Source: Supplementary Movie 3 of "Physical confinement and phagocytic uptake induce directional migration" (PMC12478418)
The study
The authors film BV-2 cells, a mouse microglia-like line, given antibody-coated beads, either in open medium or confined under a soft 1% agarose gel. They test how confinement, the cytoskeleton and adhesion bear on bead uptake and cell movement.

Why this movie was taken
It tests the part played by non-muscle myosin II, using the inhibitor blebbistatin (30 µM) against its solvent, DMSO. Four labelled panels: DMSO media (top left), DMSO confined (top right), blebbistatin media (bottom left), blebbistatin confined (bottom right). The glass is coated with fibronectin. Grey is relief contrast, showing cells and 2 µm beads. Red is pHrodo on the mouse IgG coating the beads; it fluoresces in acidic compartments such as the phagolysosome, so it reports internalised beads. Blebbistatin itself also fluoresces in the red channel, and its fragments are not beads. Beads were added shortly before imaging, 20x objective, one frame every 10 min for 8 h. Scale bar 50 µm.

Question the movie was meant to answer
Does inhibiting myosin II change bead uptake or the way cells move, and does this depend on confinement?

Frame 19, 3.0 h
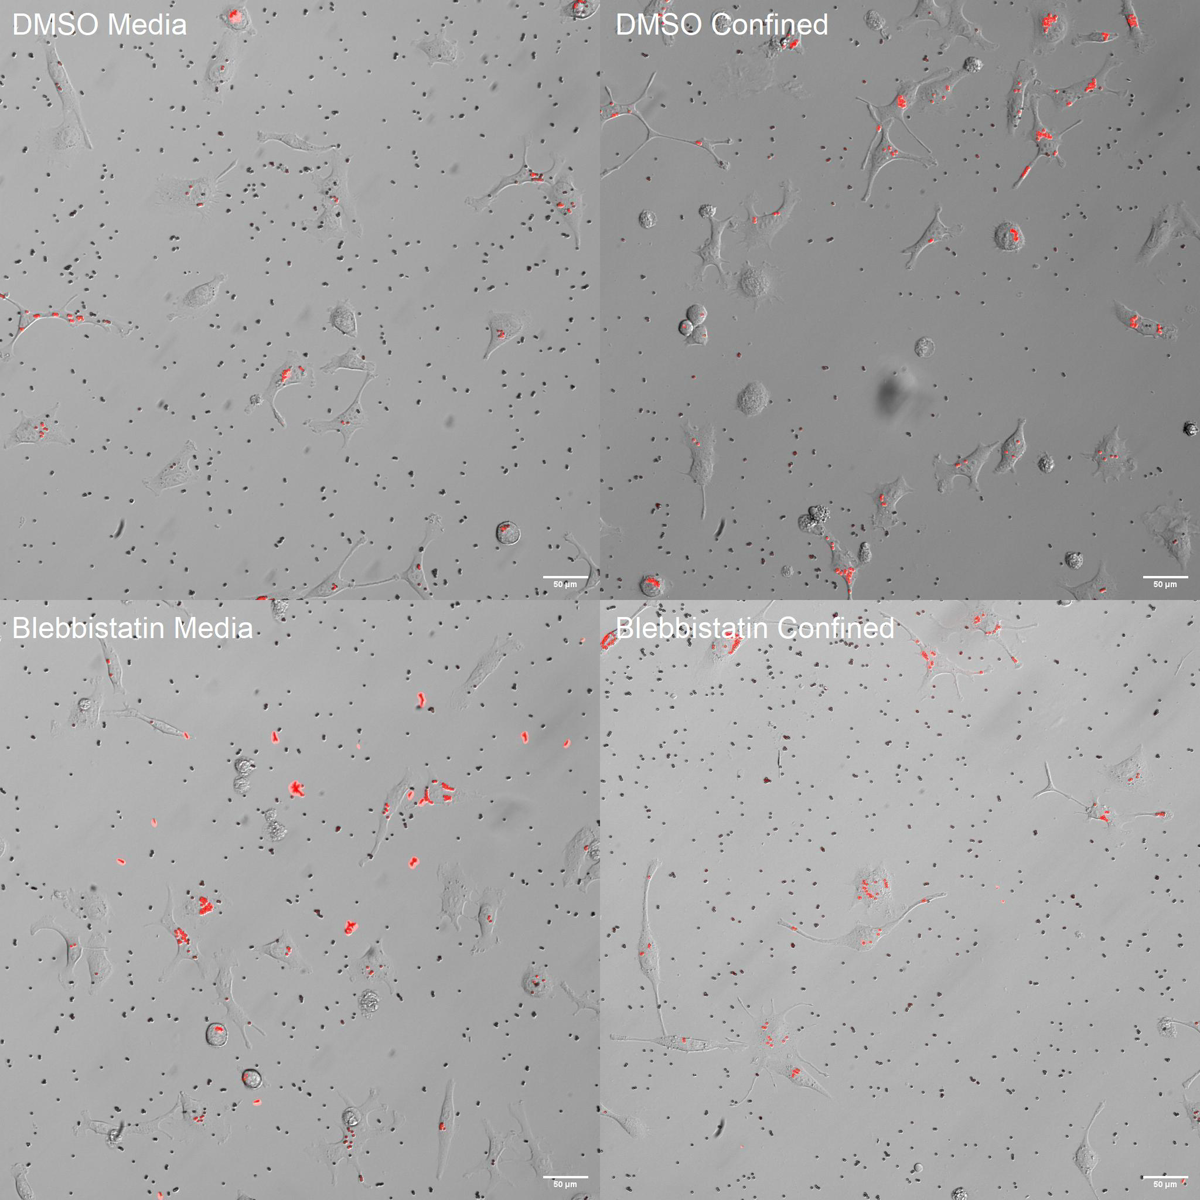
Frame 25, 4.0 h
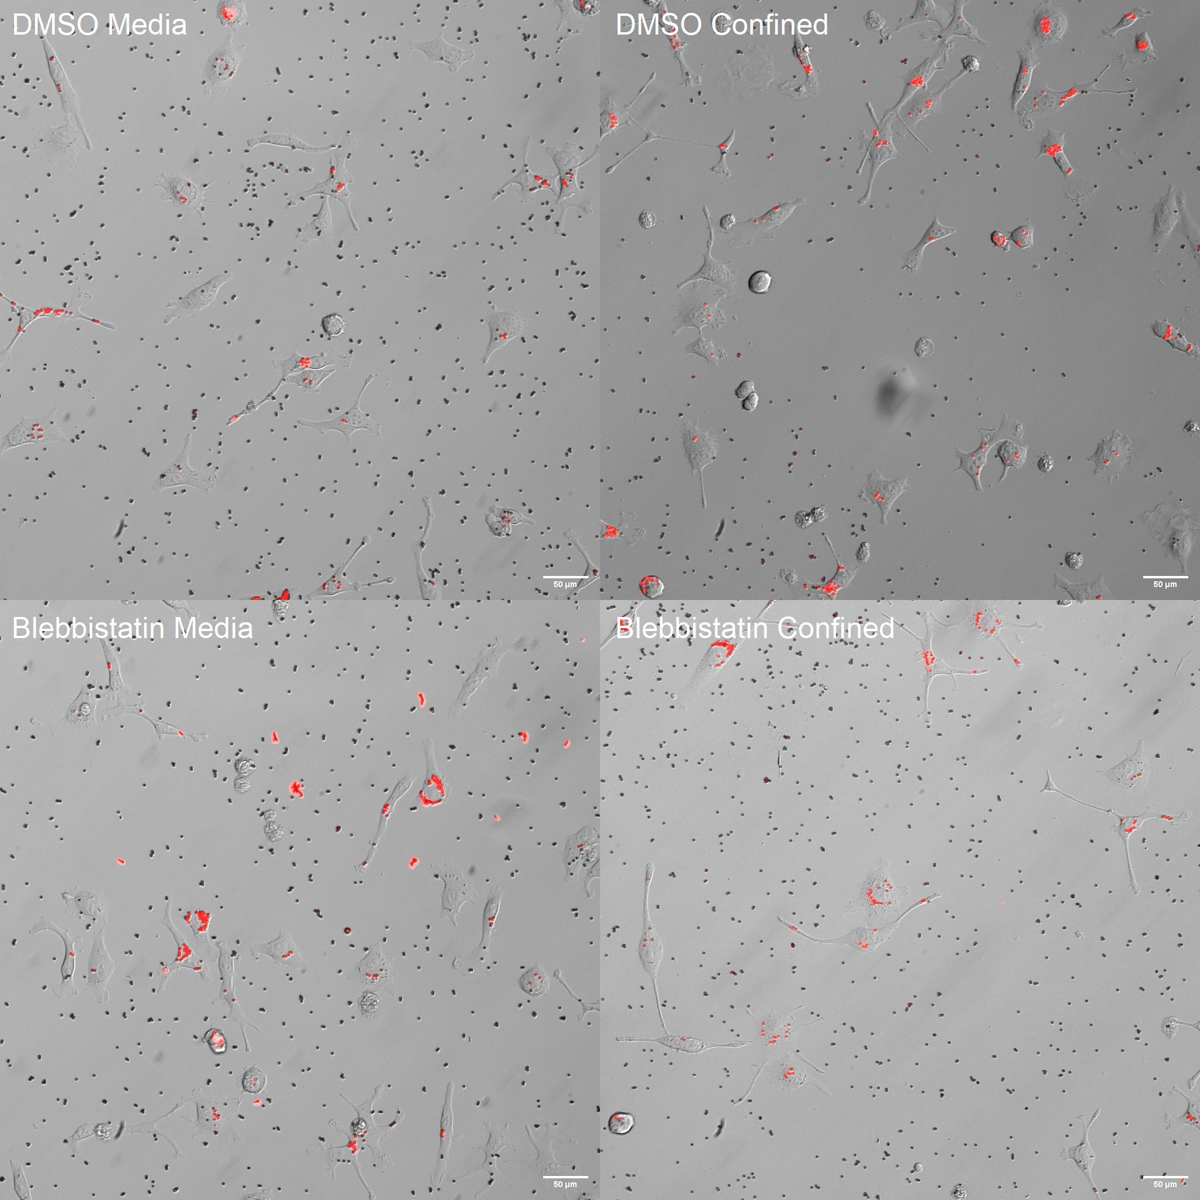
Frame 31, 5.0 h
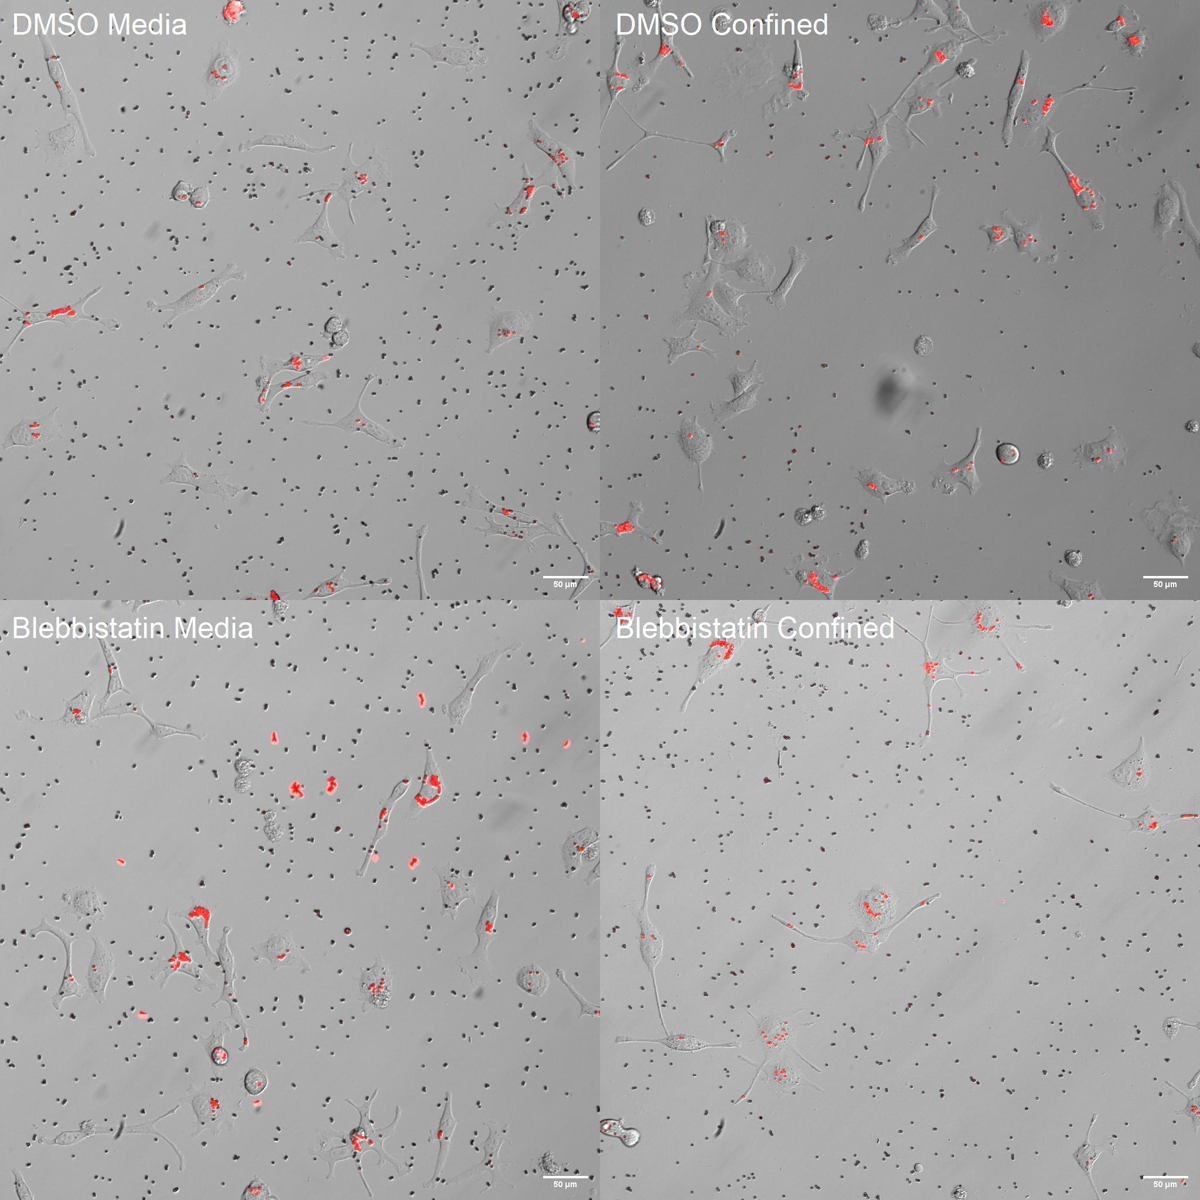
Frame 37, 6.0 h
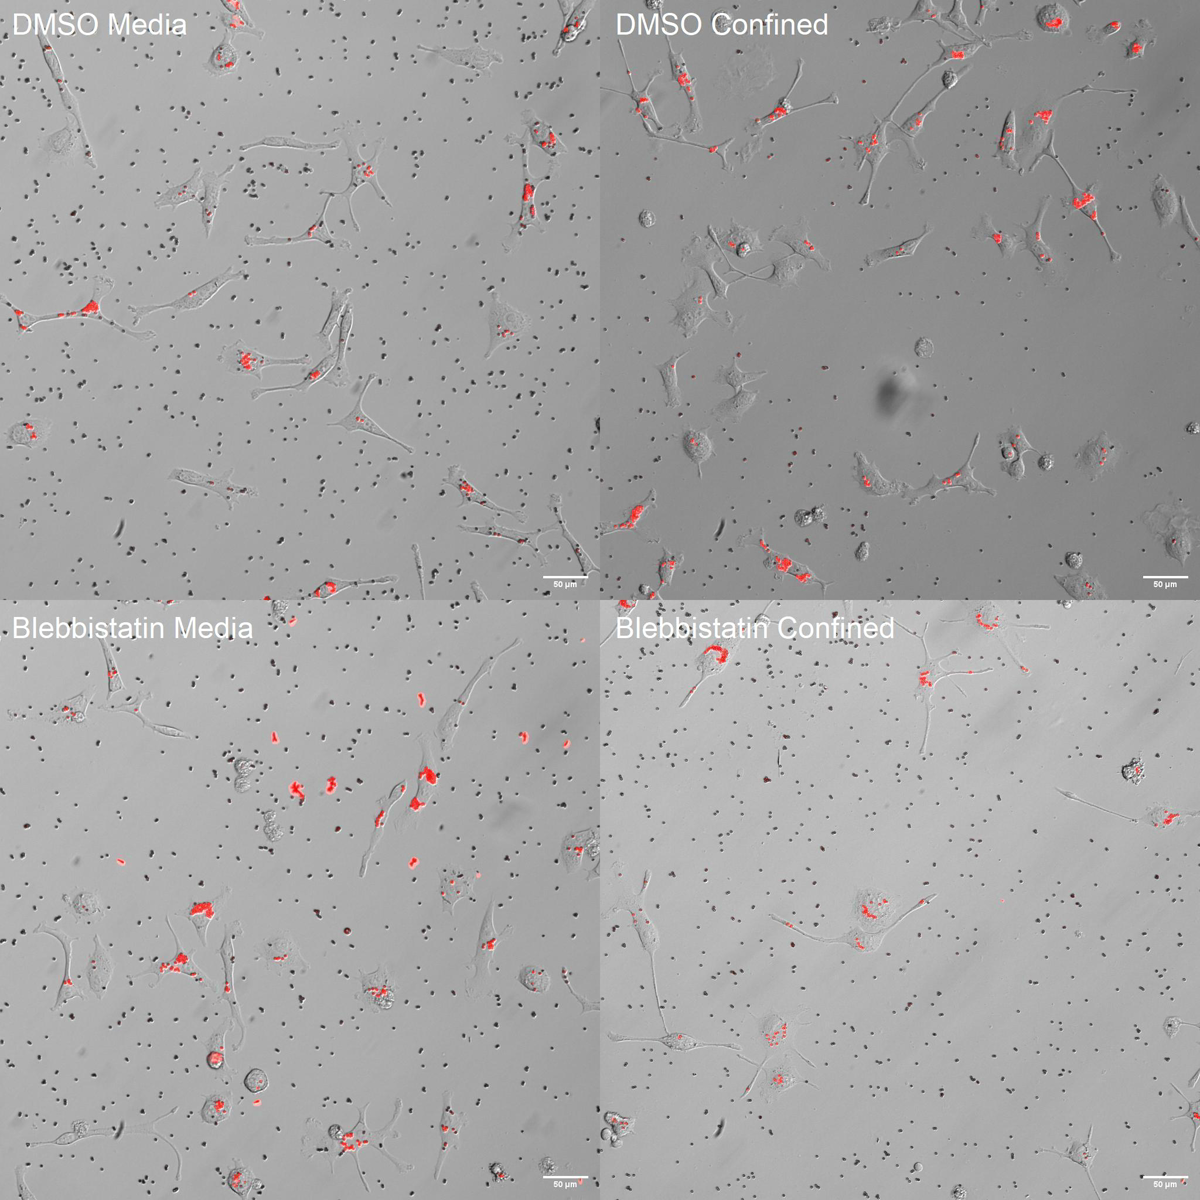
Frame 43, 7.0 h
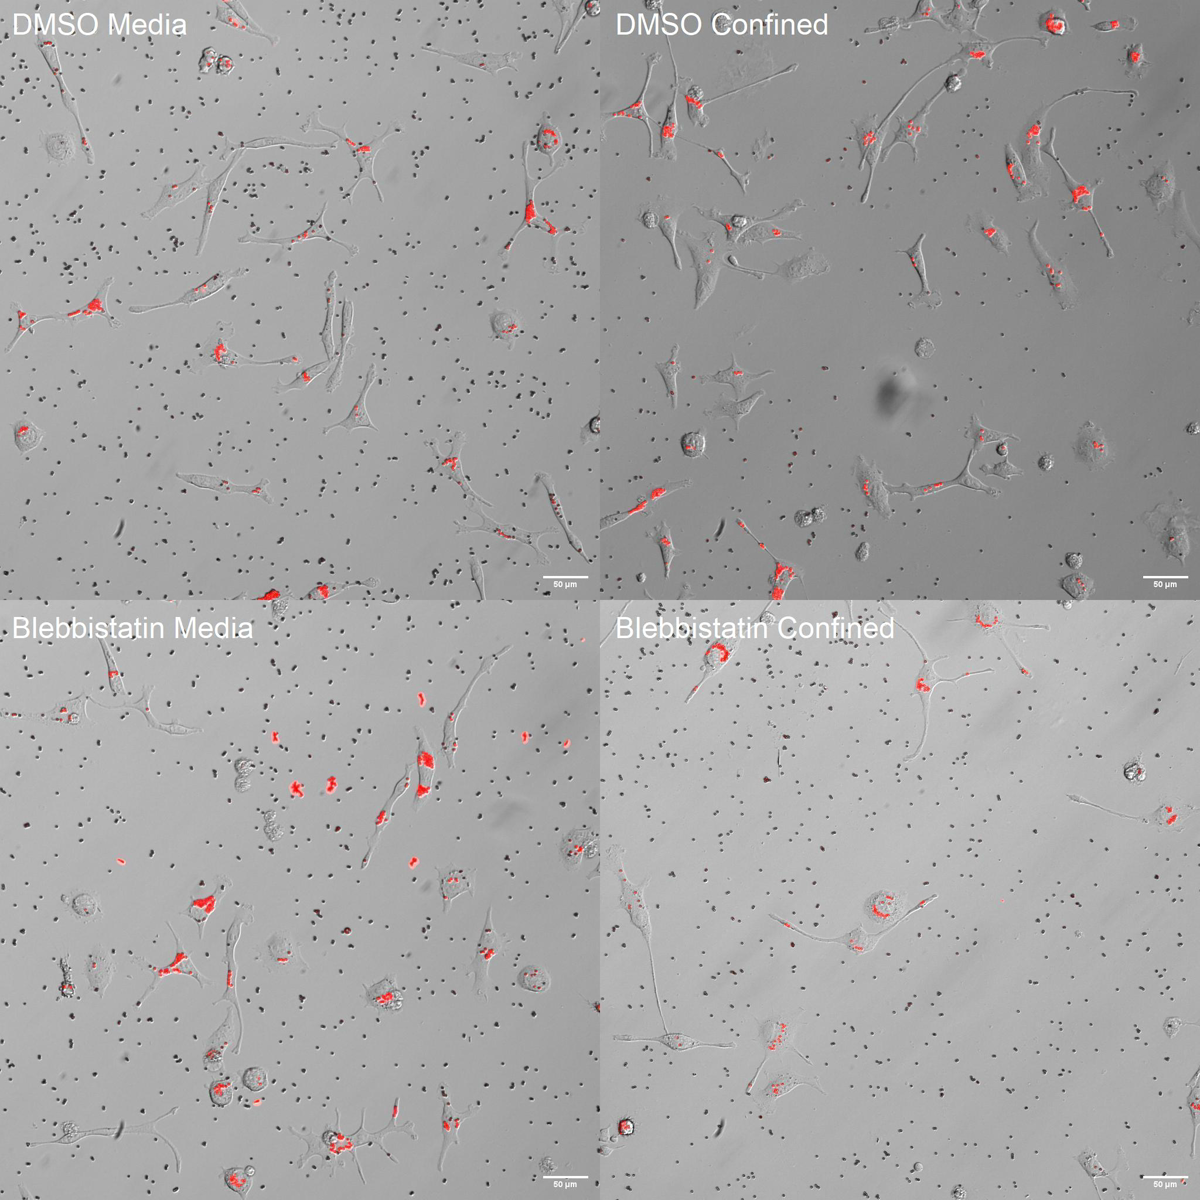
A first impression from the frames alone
A small inert round body is picked up, carried and apparently overlain or engulfed by a confined cell. Seen: a small, round, bead-free body hardly moves from 0 h. A branched cell touches it at about 2.8 h, and the body then shifts with its neighbours. From about 5.0 to 5.8 h it lies inside the outline of a flat cell, with bright beads beside it, and it is still associated with that cell group at about 7 h. Known: microglia-like cells engulf dead cells as well as IgG particles. Inference: this may be a control cell engulfing a corpse or unspread cell more than 10 µm wide under a gel roof, alongside its bead load. The body could instead sit on top of the cell or be pushed along by it, and the pHrodo beside it could be the host's own beads.

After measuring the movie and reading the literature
A cell hauls a probable corpse for hours
In one event under a soft gel, a microglia-like cell pulled in a small, motionless, probably dead cell and lost it to a neighbour, which carried it for about four hours without visible breakdown; four other bodies in that field were displaced by cells, two were touched and left, and similar captures occur in two other movies, one of them in open medium.

Two decisive tests cannot be run: there is no death marker, and no membrane label or depth to show enclosure. What follows rests on shape and movement.

The event is real. A small grainy body, 18-20 um across against 27-31 um for rounded live cells, stays within about a pixel for 2.7 h. Between frames 17 and 18 it jumps about 15 um to the arm of a branched cell probing beside it. It leaves that arm at frames 24-27 and travels along the edge of a second cell that already carries red beads. From frames 28 to 43 body and beads move together (r=0.74 over 15 steps, no shuffle of 5,000 as high). The body ends about 87 um away, with what appears to be the same second cell.

Was it swallowed? Not completely, on balance. It lies inside the flat host's outline at frames 30-37, which favours enclosure. But its distance from the host's beads varies from 3 to 21 px, it is at or outside the host's edge at frames 44-46, and it loses neither size nor contrast. A slow phagosome or thin sleeve remains possible. The beads were in the host before the meeting and say nothing about the body.

How common is it? Of 11 inert bodies picked by eye in this panel, five were displaced, carried or seized. Two were touched by bead-bearing cells and left behind; four were not seen to be moved. Only one of the five clearly changed host, and another of the five may have been engulfed. One round body respread early, so roundness alone does not mean death. Two of five other movies show a capture: one under gel on PEG-PLL and one in open medium, where a cell breaks up on camera and a bead-bearing neighbour gathers most of the remains. Confinement is thus not required, and I have dropped that idea. The search elsewhere was partial.

Death, receptor-mediated binding and the cause of the exchange are inferred or untested. Mer can tether apoptotic cells separably from engulfing them, but was not tested here.

In the passages, figures and supplements examined, including both figures of the blebbistatin experiment, the source paper reports beads and migration only. The nearest known result is in zebrafish retina, where glia contest and pass dying cells. What is left as new is one exchange between two cells of a microglia-like line and about four hours of carriage: a modest case of a known behaviour. Annexin V, a membrane marker, confocal depth and matched open-medium counts would settle it.

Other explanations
1. Complete engulfment by B in a slow, undegraded phagosome (about 25%). For: inside the outline f30-37, beads overlap at f34-36, co-movement. Against: at or beyond the edge f44-46, no loss of size or texture.
2. Passive sticking or pushing by crowding (about 25%, overlaps the main reading). For: 2 of 11 bodies were touched and left, so contact is not sufficient; no recognition marker. Against: pulled towards A at f18, and follows B.
3. Living unspread cell (about 12%). For: another round body in the panel respread by f7. Against: this one stayed small and grainy for 8 h.
4. Drift, focus or display artefact (<2%): drift 2 px or less, static beads and an unmoved body stay put.
5. Red marking an acidified corpse (<5%): the beads were in B before contact.
6. Confinement causes it (about 5%): one open-medium capture in Movie 2 speaks against a requirement.

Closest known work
Nearest: PMC10820749 (opened by passages), zebrafish retina: Müller glia contact and cup dying cells that microglia then pull away; wrestling for targets and lateral passing between Müller cells. Same: a dying cell seized by one phagocyte ends with another. Differs: in vivo, death marker, Müller-to-microglia or Müller-to-Müller, microglia complete engulfment. Left as new here: one exchange between two cells of a single microglia-like line, then about 4 h of carriage without visible breakdown.
PMC9674339 (opened by passages): microglia engulf at branch tips and carry phagosomes to the soma in minutes; some attempts abort. Differs: a phagosome forms.
PMC7262594 (opened by passages): Drosophila macrophages draw corpses in by filopods under spatial constraint. Differs: organism, no exchange.
PMC4669813 (opened by passages): Mer tethers apoptotic cells separably from engulfing them; a candidate mechanism, untested here.
PMC7612538 and PMC11524473: search results only, not opened.

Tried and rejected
Dropped since the first draft: the idea that confinement stalls uptake of large targets, because an open-medium capture exists. Dropped: any suggestion that contact reliably leads to capture, because 2 of 11 bodies were touched and left. Texture-peak tracking drifts onto host structures after about f42; replaced by hand-seeded disc fitting. The template screen mostly flags bead clumps and live cells, and misses bodies attached from the start; it also missed the Movie 2 open-medium capture. One seed in Movie 6 and one in Movie 2 were unclear and not counted. Red beads as evidence of corpse acidification rejected.

